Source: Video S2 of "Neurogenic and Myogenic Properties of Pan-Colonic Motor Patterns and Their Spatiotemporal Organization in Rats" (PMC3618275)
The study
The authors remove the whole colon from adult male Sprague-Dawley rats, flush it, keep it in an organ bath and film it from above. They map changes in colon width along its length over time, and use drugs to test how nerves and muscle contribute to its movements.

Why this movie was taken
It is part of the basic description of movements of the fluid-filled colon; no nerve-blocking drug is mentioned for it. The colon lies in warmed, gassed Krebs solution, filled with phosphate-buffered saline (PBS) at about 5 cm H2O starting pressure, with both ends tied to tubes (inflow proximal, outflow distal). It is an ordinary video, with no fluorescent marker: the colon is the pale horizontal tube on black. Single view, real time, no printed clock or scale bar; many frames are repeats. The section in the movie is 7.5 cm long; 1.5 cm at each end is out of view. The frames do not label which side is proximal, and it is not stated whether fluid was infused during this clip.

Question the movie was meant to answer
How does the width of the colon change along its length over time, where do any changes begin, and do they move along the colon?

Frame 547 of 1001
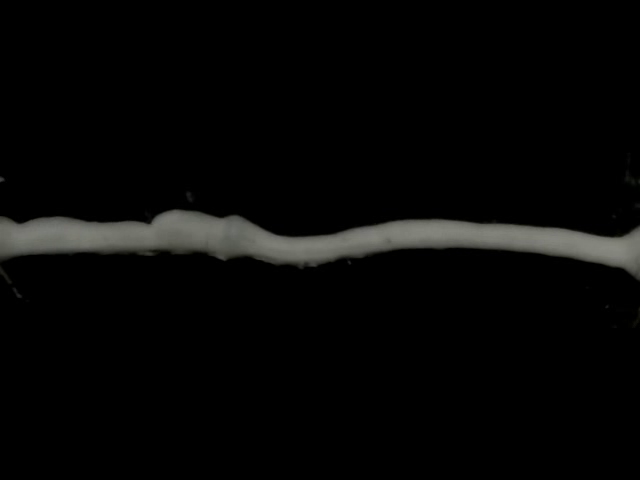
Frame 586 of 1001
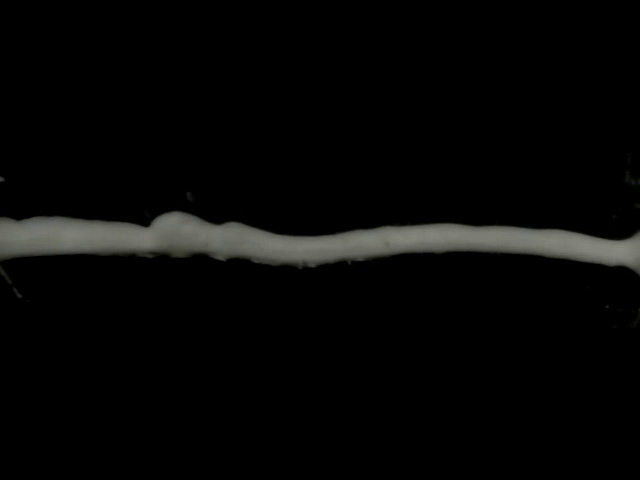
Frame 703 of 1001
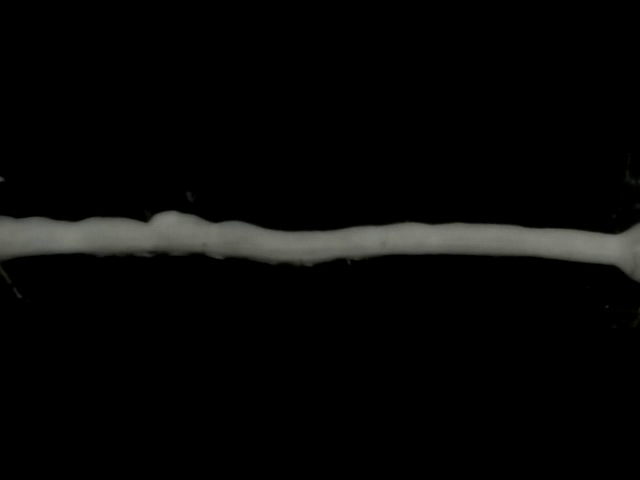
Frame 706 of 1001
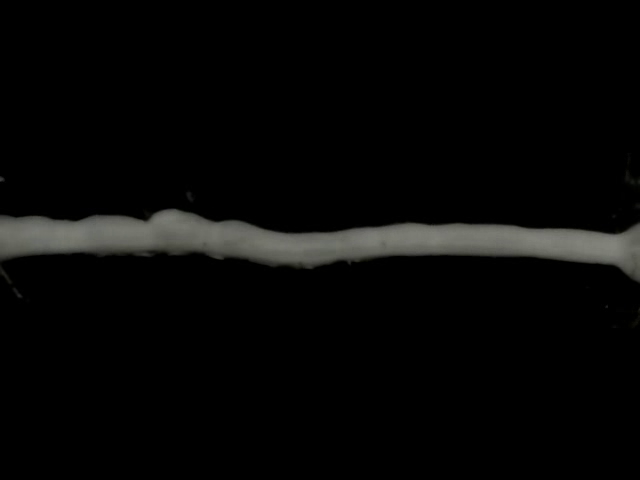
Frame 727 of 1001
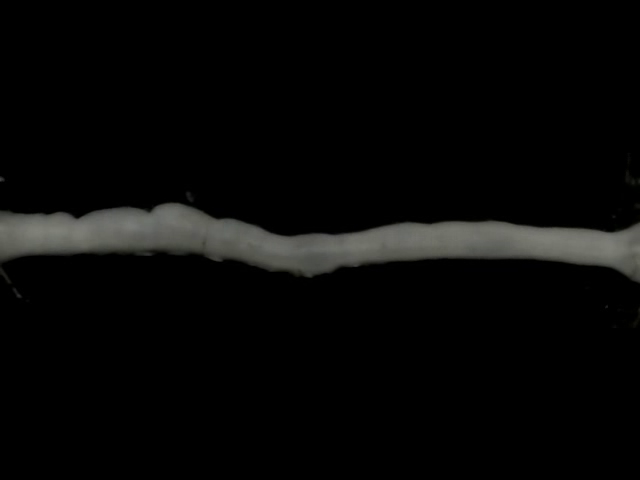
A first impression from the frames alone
The second strong contraction does not leave the view: its front stops about 3 mm short of the edge and waits there. The notes say this front passed out of sight by about frame 600. In the close-ups its narrowest point moves toward the edge until about frame 543, then stays at almost the same place through frame 714. The flared gut beyond it stays visible throughout. That flare narrows to its smallest around frame 600, still clearly wider than the neck, then widens again without the neck moving. Both strong fronts in this movie therefore stall inside the view, the first at the hump and the second here. Possible causes (inference) are a regional boundary in innervation or coupling, loss of drive, or back-pressure from fluid held in the hidden end.

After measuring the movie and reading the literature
Gut contraction slows, nearly stops, then backs off
In an isolated rat colon, one strong squeezing wave slows near the far end of the view, turns round just inside the edge and slowly backs up; the study's authors already describe and plot waves that can stop short of the far end and relax from that end first.

What could not be tested comes first. The cause of the stop is open: there is no pressure record, no nerve or muscle recording, and the last 1.5 cm of colon is hidden. I also could not confirm that the movies show one colon; registration of bath marks and hump failed.

The movie shows one 'interrupted' long distance contraction (LDC) in a fluid-filled rat colon. The claim was that its second part stops 3 mm inside the distal edge at frame 543 and waits until frame 714. In this one front (1 of 1) that is half right. The edge narrows from 74 to 35 px (frame 607) but never reaches the 25 px of the neck, at four thresholds. But the shoulder does not wait at frame 543. It creeps distally until about frame 600, slowing from about 1.7 to 0.3 px per frame, then retreats about 1.5 mm by frame 700. At its furthest it is about 0.6 mm from the edge; '3 mm' fits only the narrowest point of the neck. The first reader's own refutation test, continued advance after 543, is met. Drift and repeated frames do not explain it.

Elsewhere, both LDCs in S1 stop about 15 mm from the edge and the distal front in S3 about 3.7 mm from it; the S4 LDC reaches the edge. That makes 4 of 5 fronts stopping inside the view. S4 is not a clean contrast: its edge (32.7 px) also stays wider than its neck (26.1 px), and the movie is dim.

The best explanation is ordinary: this is where an LDC ends. The paper says LDCs reach the distal end most often but cover at least two thirds of the colon, that interrupted ones travel 10.6 cm in colons averaging 13.8 cm, that relaxation starts most distally and runs orally, and that fluid flows back. Edge re-widening from frame 607, before bulk relaxation near 700, fits. Fig 1b plots this contraction and the next distal one; Fig 1a shows earlier stops. A later rat study repeats the two-thirds statement; a rabbit study discusses termination with passive backflow.

Against my reading: the paper calls the relaxation sudden, whereas the first 90 frames here are slow and local; and Fig 1b stays dark to its border, so a weaker contraction going on out of view remains possible. A fixed boundary is not excluded either, since the two S1 LDCs stop within 4 px of each other. A tube limit is unlikely, as the edge later closes to 27 px.

What remains new is the measured slowing and reversal of one tip, which is minor.

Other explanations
(1) Back-pressure or refilling from the hidden end stalls and reverses the tip. For: the gut ahead bulges (edge 64 to 74 px) and re-widens while the neck stays closed; fluid flows back from the outflow column after an LDC. Against: none measured. Test needed: pressure on both sides; cannot be run. About 40% as a contributor; compatible with the best explanation.
(2) Fixed regional boundary. For: the two S1 LDCs stop within 4 px of each other. Against: limits differ between movies (x about 509, 608, 634), but this counts only if the colon is the same, which registration failed to show. About 15%.
(3) Outlet tube (4 mm, about 34 px) limits closure. Against: the edge later closes to 26.7 px. Remaining: the tied end out of view may tether the flare. About 5%.
(4) A weaker contraction went on out of view. For: the margin is only about 0.6 mm; the edge did narrow by half; the S4 LDC also has an edge wider than its neck; Fig 1b is dark to its border. Against: the edge re-widens while the neck stays shut. About 25%.
(5) Drift, threshold or repeated frames: rejected.

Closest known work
PMC3618275 (opened, source): nearest. Plots this contraction in Fig 1b and describes the class of event; does not measure the tip. What is left as new is only that measurement, in one contraction.
PMC11101669 (opened in passages): same preparation; LDCs propagate most often to the distal end, at least 2/3 of the colon; control length 8.38±1.83 cm. Differs: yeast extract; no analysis of the tip in the passages read.
PMC3997013 (opened in passages): rabbit distal colon; peristaltic contractions end when excitation is transient or distension drops, with passive backflow. Differs: species; here the front slows while the gut ahead is still distended.
PMC5266733 (opened in passages): rat large intestine, force transducers; propagating against non-propagating contractions. Differs: no diameter map.

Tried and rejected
Same-preparation test by registering bath marks and hump between movies: did not confirm (correlations 0.04-0.37), so the comparison of stopping sites is weak. S4 as a control where the front passes: only partly usable (dim; edge still wider than neck). Bottom-edge bumps as tissue landmarks: pixel-step aliasing, so tissue sliding near the tip was not measured. Narrowest-point tracking: jumps along the flat neck; shoulder contours used instead. Speeds are per frame because scale bars read by eye gave differing frame rates. Outlet-tube limit rejected.

